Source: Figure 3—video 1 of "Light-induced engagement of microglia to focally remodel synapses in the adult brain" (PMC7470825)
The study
The authors use a two-photon laser to damage single synaptic sites in the retrosplenial cortex of living, anaesthetised adult male mice, image dendrites and axons before and afterwards, and test what role microglia play in any structural changes. Some mice are fed PLX3397, a CSF1 receptor inhibitor, for 4 weeks to deplete microglia.

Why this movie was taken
It is the Spine-PD (spine photodamage) example from a microglia-depleted brain. One dendritic spine is targeted with a line scan about 1 µm long (850 nm, 1 s). Green is EGFP under a Thy1 promoter, in a subset of cortical pyramidal neurons, and shows a dendrite; red is tdTomato driven through Cx3cr1, which labels microglia; overlap would look yellow. An orange line marks the laser target. A title card reads "Spine-PD". The printed clock is in minutes: 0' is before the damage, then images every 10 min from 10' to 120'. Single view; no scale bar seen in the frames checked.

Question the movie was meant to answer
What happens to the dendrite and its spines over 2 h after laser damage to one spine when microglia have been depleted?

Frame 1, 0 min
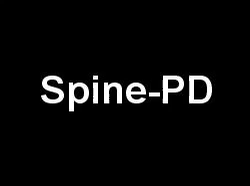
The system is a dendrite of a cortical pyramidal neuron in the retrosplenial cortex of a living mouse, studded with spines, each usually the receiving side of one excitatory synapse. A spine's head holds receptors and an actin scaffold, and its thin neck partly isolates it from the shaft, so damage at one spine could stay local or spread as calcium entry, swelling or cytoskeletal loss. Cytosolic EGFP fills the neuron and so reports its shape, not whether its synapses work.

Normally microglia survey such synapses with motile processes. In other work, these processes converge on laser injuries within minutes, guided largely by ATP acting on P2Y12 receptors, and can shield or engulf damaged material. Microglia need CSF1 receptor signalling to survive, so four weeks of PLX3397 should have removed most of them, and tdTomato from Cx3cr1 would reveal any that remain. The experiment asks what the neuron does by itself after one spine is hit: whether that spine shrinks, disappears or recovers, and whether its neighbours or the shaft change.

No tissue is visible yet, only the title "Spine-PD", so the dendrite's starting state and the extent of depletion cannot be judged until the pre-damage image.

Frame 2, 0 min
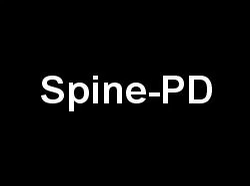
The dendrite and its surroundings have still not been shown: the title card is unchanged, so no biological time has passed and nothing can yet be said about the neuron, its spines or any remaining microglia.

The pre-damage image, when it comes, will matter because cortical spines are not static even without injury. In other imaging work, spine heads fluctuate in size over minutes as their actin turns over, while most spines on adult pyramidal neurons persist for days or longer. A small change in one spine after the laser would therefore mean little by itself. Loss of the targeted spine, or coordinated change in several neighbours within 2 h, would be harder to put down to ordinary turnover.

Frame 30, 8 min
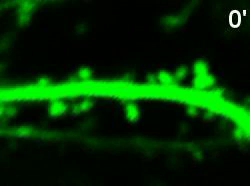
The dendrite now appears in its undamaged state: the printed clock reads 0', so this is the baseline. Its shaft is smooth and continuous, without the beading that swelling or excitotoxic stress typically produces, and it carries a dozen or so spines. Several have large heads on short stalks, the form that in other work goes with strong, long-lived synapses. Near the bend, two or three heads crowd together and cannot be separated cleanly. EGFP signal in a spine scales roughly with its volume, so the fainter ones are probably smaller or partly out of focus; the shaft is saturated, which would hide modest changes there.

A thin, fainter process with a swelling runs alongside, probably an axon with a bouton.

No tdTomato-labelled microglial process is evident near the dendrite. That fits depletion, though one small field cannot prove it. No laser target is marked yet, so any of these spines could be the one hit.

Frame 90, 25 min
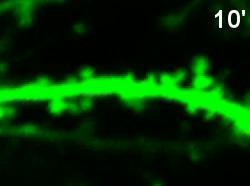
The laser has hit the isolated, large-headed spine halfway along the dendrite, and by the printed 10' that spine has lost its shape. Its bright, compact head is gone, leaving a dim, broad stub against a shaft that now bulges at the spine's base. Bleaching alone is an unlikely cause, because in other work cytosolic EGFP diffuses back from the shaft through an intact neck within seconds. The head has therefore probably collapsed or lost its connection, perhaps through membrane damage, calcium entry and actin breakdown. The bulge could be local shaft swelling or the spine's remains drawn into the shaft.

The damage looks confined: the shaft is unbroken and unbeaded, and neighbouring spines persist. Small differences in them, including sharper stubs opposite the target, could reflect a slight focus or brightness change, since the nearby axon also looks fainter.

No tdTomato-labelled process has reached the site, so this early loss evidently did not need visible microglial contact, although arrivals between images would be missed.

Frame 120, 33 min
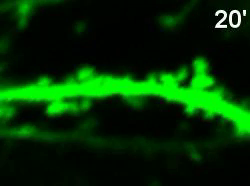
By the printed 20', the damaged spine has not rebuilt its head, and the dendrite seems to be settling around the injury. The bulge at the spine's base has largely flattened, leaving a smoother shaft edge with only a dim remnant beside it. Brief local swelling that the neuron corrected by pumping out ions and water would fit, as would absorption of spine material into the shaft, though a small focus shift could also thin this edge. The remnant's persistent dimness still argues against simple bleaching: it may be a thin, collapsed stub or a fragment cut off from the shaft's cytoplasm.

Neighbouring spines persist, and the shaft remains continuous and unbeaded, so injury has not visibly spread. One large spine nearby now looks more detached from the shaft, probably because its neck is out of focus. The stubs opposite the target have softened, supporting the earlier caution about focus. Still no tdTomato-labelled process is visible at the site.

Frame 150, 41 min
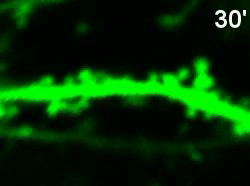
By the printed 30', the damaged spine is still declining: its remnant has flattened into a faint smear against the shaft, with no head re-forming. Several neighbouring spines look sharper than before, so a general loss of focus would not easily explain this fading. The remnant is probably being resorbed into the dendrite as its actin scaffold disassembles, or, if it was cut off, losing its remaining EGFP through leakage or breakdown. These images cannot separate the two.

The neighbours remain in place, and the large spine that seemed detached at 20' joins the shaft again, so its neck had probably been out of focus. Beside it, a dim bulge that was absent at 0' now stands out from the shaft. It could be a new protrusion or an existing one tilting into view. The middle of the shaft also lies about 0.15 µm farther from the lost spine's side than before damage (taking the drawn laser line as 1 µm), while its ends have moved little. The dendrite may have bent slightly at the injury, though tilt could look the same.

The shaft remains unbeaded, so the neuron is still containing the injury. With no tdTomato-labelled process visible, the remnant's decline appears to be proceeding without obvious microglial engulfment.

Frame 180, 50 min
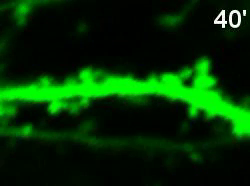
The damaged spine remains collapsed at the printed 40', with only a faint smear along the shaft and no new head. Its loss has therefore had two phases: the head went within the first 10 min, as expected of direct laser damage, and the remnant has since thinned slowly, with little further change in this interval. That slower phase could be resorption into the dendrite or breakdown of a severed fragment. A connected stub could also look this dim simply because it holds little cytoplasm.

Neighbouring spines persist, including the crowded heads near the bend. Some of these lean or blur together, but spines on both sides of the shaft shift similarly while the nearby axon sharpens, so slight tissue movement or a focus change is more likely than remodelling. The shaft stays continuous and unbeaded, and no clear tdTomato-labelled process appears, so the injury still looks confined to one spine without visible microglial shielding.

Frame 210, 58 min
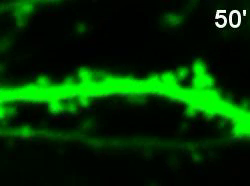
The damaged spine has still not re-formed a head by the printed 50', but its remnant has stopped fading: the dim patch along the shaft is as visible as at 40', perhaps slightly more compact. That plateau weakens the earlier idea of steady ongoing resorption. A leaky fragment would probably have lost its soluble EGFP by now, so what remains is more likely a small stub still sharing cytoplasm with the shaft, or a fragment whose membrane has resealed. In a microglia-depleted brain such debris might also be cleared slowly, though this movie has no comparison to test that.

The dim head near the bend now stands clear of its larger neighbour, but the adjacent tall spine and stubs opposite shift too, so tissue movement or a focus change explains this better than remodelling. The other spines persist, the shaft is unbeaded, and no clear tdTomato-labelled process appears, so the neuron continues to confine the loss.

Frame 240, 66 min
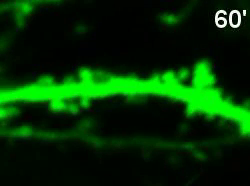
One hour after the injury by the printed clock, the neuron has neither rebuilt the damaged spine nor cleared its remnant. The stub is still a dim patch against the shaft, with no head, and has held nearly steady since 40'. This second unchanged interval supports a stable end state over slow resorption. Spine heads can remodel their actin within minutes, so an hour without regrowth suggests that the scaffold or synaptic contact needed to hold a head is gone, though EGFP cannot show either directly.

Near the bend, the tall spine looks broader and fuses with its neighbour. True swelling is possible, but spines farther along the dendrite are also stretched sideways and the nearby axon's varicosities change shape, so tissue movement or a focus shift changing how the heads overlap is more likely. The other spines persist, the shaft is unbeaded, and there is still no clear tdTomato-labelled process, so the lasting loss remains limited to the targeted spine.

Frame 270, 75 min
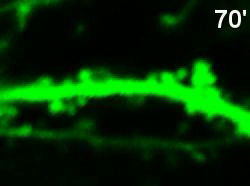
The damaged spine has still not recovered by the printed 70', and its remnant has changed little. It remains a weak haze along the shaft, slightly less compact at its base but reaching no less far out, so there is no net loss. The nearby axon is as bright as at 60', so a dimmer image is not hiding a change. A third nearly steady interval supports a stable end state over continuing resorption, although a stub and a sealed-off fragment would look the same.

Across the shaft, the dim bulge beside the large spine has faded in its middle while its outer rim has not drawn back, so it begins to look like a thin arch. Either a slender protrusion is extending there or one is tilting into the imaged plane.

The tall spine near the bend now shows a rounder head with a side lobe instead of the broad, fused shape at 60'. Overlapping heads seen in a shifting plane explain that better than lasting swelling. The other spines persist, some in softened outline, and the shaft stays unbeaded. With no clear tdTomato-labelled process nearby, the injury still appears confined to one spine without visible microglial contact.

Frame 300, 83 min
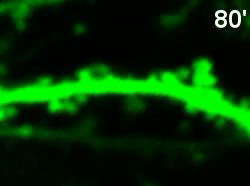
The neuron now has a dim, broad blob extending from the shaft at the lost spine's site, the printed 80'. It reaches about 0.8 µm from the shaft, taking the drawn laser line as 1 µm, and is the strongest signal beyond the shaft there since 10'. This breaks the steady state seen from 40' to 70'. A new protrusion could be starting from the damaged site, or material lying above or below the earlier plane may have come into view. The blob lacks the compact brightness of a restored head, so the synapse's spine has not recovered.

The plane has certainly shifted: the nearby axon has dimmed by about half, and distant processes elsewhere in the field have changed in opposite directions, which an injury at one spine would not cause. The arch across the shaft is clearer too and now stands farther out. A plane shift is therefore the simpler explanation for both, but it does not exclude growth.

The tall spine near the bend keeps its rounded head and side lobe, so its earlier broadening did not lead to progressive swelling. The other spines persist, and the shaft remains unbeaded. With no clear tdTomato-labelled process nearby, whatever is appearing at the site does so without visible microglial contact.

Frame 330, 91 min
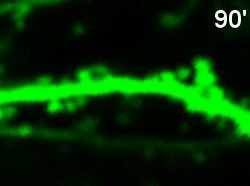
By the printed 90', a small, discrete spot has appeared about 1.2 µm from the shaft, near where the tip of the lost spine's head had been. The broad blob of 80' has dimmed to faint material between spot and shaft. The spot's place was at background level from 10' to 70', so it is not a remnant that stayed visible throughout. It is far dimmer than the original head, so the neuron has not rebuilt that spine.

A thin protrusion reaching out from the damaged site would fit, as would a severed fragment or a neighbouring process entering the plane. The nearby axon was similarly faint at 10' and 20', when nothing lay here. That weakens, without excluding, a pure focus explanation, because tissue tilt can differ locally. The arch across the shaft persists.

At the base of the tall spine, a small dark gap now separates it from a neighbouring bulge. This supports overlapping spines or necks rather than one swollen structure, although brief remodelling cannot be excluded. The other spines persist, the shaft remains continuous and unbeaded, and no clear tdTomato-labelled process appears, so the loss of the targeted spine still stands without visible spread.

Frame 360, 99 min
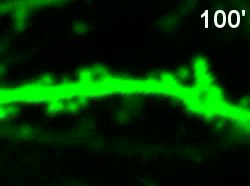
By the printed 100', the spot beside the lost spine's site has brightened, and faint material now joins it to the shaft. Together they look like a dim process about 1.2 µm long ending in a small knob. A thin, filopodium-like protrusion from the damaged site is possible. So are a fragment with haze beside it and a neighbouring process crossing the plane. It remains far dimmer than the original spine, so it is not a recovered head.

The focal plane has moved strongly in this image: the nearby axon and a small separate spot near the bend have faded. The brightening alone therefore cannot show growth, and the stronger evidence is that the spot has stayed at nearly the same place across two images.

The tall spine near the bend looks slimmer, while the gap at its base remains. The stub opposite it no longer stands apart from a broader shaft edge, through overlap, tilt or local swelling. Beyond the bend the shaft seems to narrow, but a blurred edge lies beside it. Tilt or a plane shift is likelier than dendrite shrinkage. The other main spines persist without shaft beading or a clear tdTomato-labelled process, so no obvious spread of injury is evident.

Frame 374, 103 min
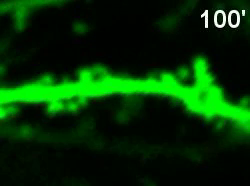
The dendrite has not been imaged again: the printed clock still reads 100' and this is the same image, so no biological time has passed. The unchanged dim process at the lost spine's site, the persisting spines and the unbeaded shaft are therefore not new evidence that the injury is stable.

The dendrite's state at 100' still leaves two questions for the remaining time points. If the knobbed process is a protrusion of this dendrite, its tip and its link to the shaft should both persist even as the nearby axon sharpens or fades. If it is a severed fragment, the tip may stay while the link does not, and a passing neighbouring process should change with the plane. The neuron could also still begin to rebuild a spine, but that would need a compact, bright head that persists across successive images, because single-image changes here have repeatedly reversed.

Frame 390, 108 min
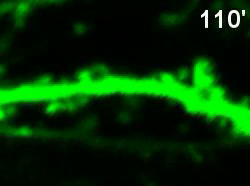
The neuron has still not rebuilt the damaged spine by the printed 110', but the small dim spot about 1.2 µm from the shaft persists at nearly the same place for a third image. The material linking it to the shaft has thinned as the nearby axon and its varicosity sharpened, so that part follows the focal plane and cannot be read as clearance or retraction. The spot's persistence while the plane changed makes it a real structure, but a thin protrusion with a faint neck, a detached fragment and an unrelated process all still fit. EGFP alone cannot tell them apart.

Beyond the bend the shaft is broad again, confirming that its narrowing at 100' was not lasting shrinkage. The tall spine has regained the side lobe seen at 70' and 80', and the gap at its base remains, so these are probably separate heads or necks that overlap differently as the plane shifts. The other spines persist, the shaft is unbeaded and no clear tdTomato-labelled process is present, so nearly two hours on there is no sign of delayed spread or visible microglial contact.

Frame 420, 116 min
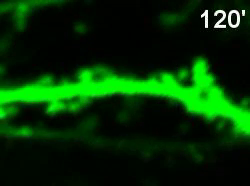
By the printed 120', two hours after the injury, the neuron has neither rebuilt the damaged spine nor lost an obvious neighbour. The small spot near the lost spine's site is still in place for a fourth image. It is slightly dimmer, but the nearby axon's varicosity has dimmed by a similar fraction, so this gives no evidence of clearance. It has not gained the compact brightness of a spine head either.

The tall spine is slimmer again, having lost its side lobe as it did at 100', while the small head beside it is sharper. That recurrence fits overlapping heads moving through the focal plane better than shrinkage.

The shaft remains continuous and unbeaded, with no clear tdTomato-labelled process. In this example, the spine's early collapse outlasted the recording without visible spread or microglial contact. Whether microglia would have altered its neighbours' fate needs comparison with non-depleted brains, and EGFP cannot show whether the surviving synapses still work.

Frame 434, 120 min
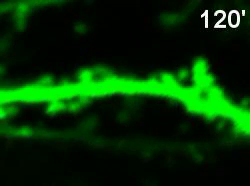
The neuron has not been imaged again: the printed clock still reads 120' and the image is the same, so no biological time has passed. The missing spine head, the dim spot beside mid-shaft and the surviving neighbours are therefore not fresh evidence of stability.

The recording ends with the spot's identity unresolved. It came into view only late, at 80' to 90', and then held its place, so it was not simply left visible after the head collapsed. It could be a thin protrusion from the damaged site, a remnant that moved into the plane or an unrelated process.

Two hours is long enough to show that the spine did not recover quickly, but short for judging replacement: in other work, new spines on adult cortical dendrites mostly appear and stabilise over days. The neuron could still replace this synapse later or lose a neighbour after a delay, and this movie cannot exclude either.

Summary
A cortical pyramidal neuron receives most excitatory input on dendritic spines, whose actin-supported heads are partly isolated from the shaft by thin necks. Cytosolic EGFP shows their shape, not their function. At 0' the dendrite was smooth and carried a dozen or so spines.

By 10' the laser-targeted spine had lost its bright head, leaving a dim stub and a bulge at its base. Bleaching alone is unlikely, because EGFP normally refills a connected spine within seconds. The bulge had largely flattened by 20', probably as local swelling resolved or spine material entered the shaft. The remnant faded by 30'–40' and then held nearly steady to 70'. From 80'–90' a new dim structure appeared at the same site, ending in a small spot about 1.2 µm from the shaft, and the spot stayed to 120'. It was far dimmer than the lost head, and the focal plane shifted as it appeared.

The shaft stayed continuous and unbeaded, though its middle shifted about 0.2 µm away from the lost spine's side within the first 40 min. The main neighbouring spines persisted, so the injury did not visibly spread. No tdTomato-labelled process was detected at any time, as expected after depletion, so the collapse and its persistence required no visible microglial contact.

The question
After one spine was damaged in this microglia-depleted brain, that spine was lost within 10 min and did not recover its head over 2 h, while the dendrite and its larger spines persisted. The 0' and 10' frames show the loss; 20', 60', 100' and 120' show no recovered head and a continuous shaft.

The movie answers the question partly. Target loss and shaft survival are clear. The fate of small spines is not, because focus shifts and crowding near the bend obscure stubs opposite the tall spine. In the study's Spine-PD example with microglia present, tdTomato-labelled processes filled the site by 10' and the shaft was displaced about three times as far. That suggests microglia add to the dendrite's movement, but one example of each cannot prove it, and neither shows whether surviving synapses work.

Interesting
1. A dim spot with a faint link to the shaft appeared at the lost spine's site from 80'–90' and persisted to 120', where signal had been at background from 10' to 70'. It could be a thin protrusion from the damaged site, a severed fragment or a neighbouring process entering the plane. Its presence is fairly certain, its identity is not, and confidence in new growth is low. Full z-stacks and EGFP photobleaching recovery would test connection, and paired depleted and non-depleted brains, followed for days, would test clearance or replacement.

2. An arch beside the large spine on the shaft's opposite side was absent at 0', a dim bulge by 30', and stood farther out and clearer from 80' to 120'. It could be a new protrusion or an existing one tilting into focus. Confidence in new growth is low. Z-stacks before and after damage, with undamaged controls, would test this.

3. Near the bend, a dark gap persisted from 90' at the tall spine's base, and stubs on the opposite side became less distinct than at 20'. Overlap and tilt are likeliest, but modest shaft swelling or small-spine remodelling is possible, with low confidence. Z-stacks with unsaturated shaft signal and later electron microscopy would distinguish these.

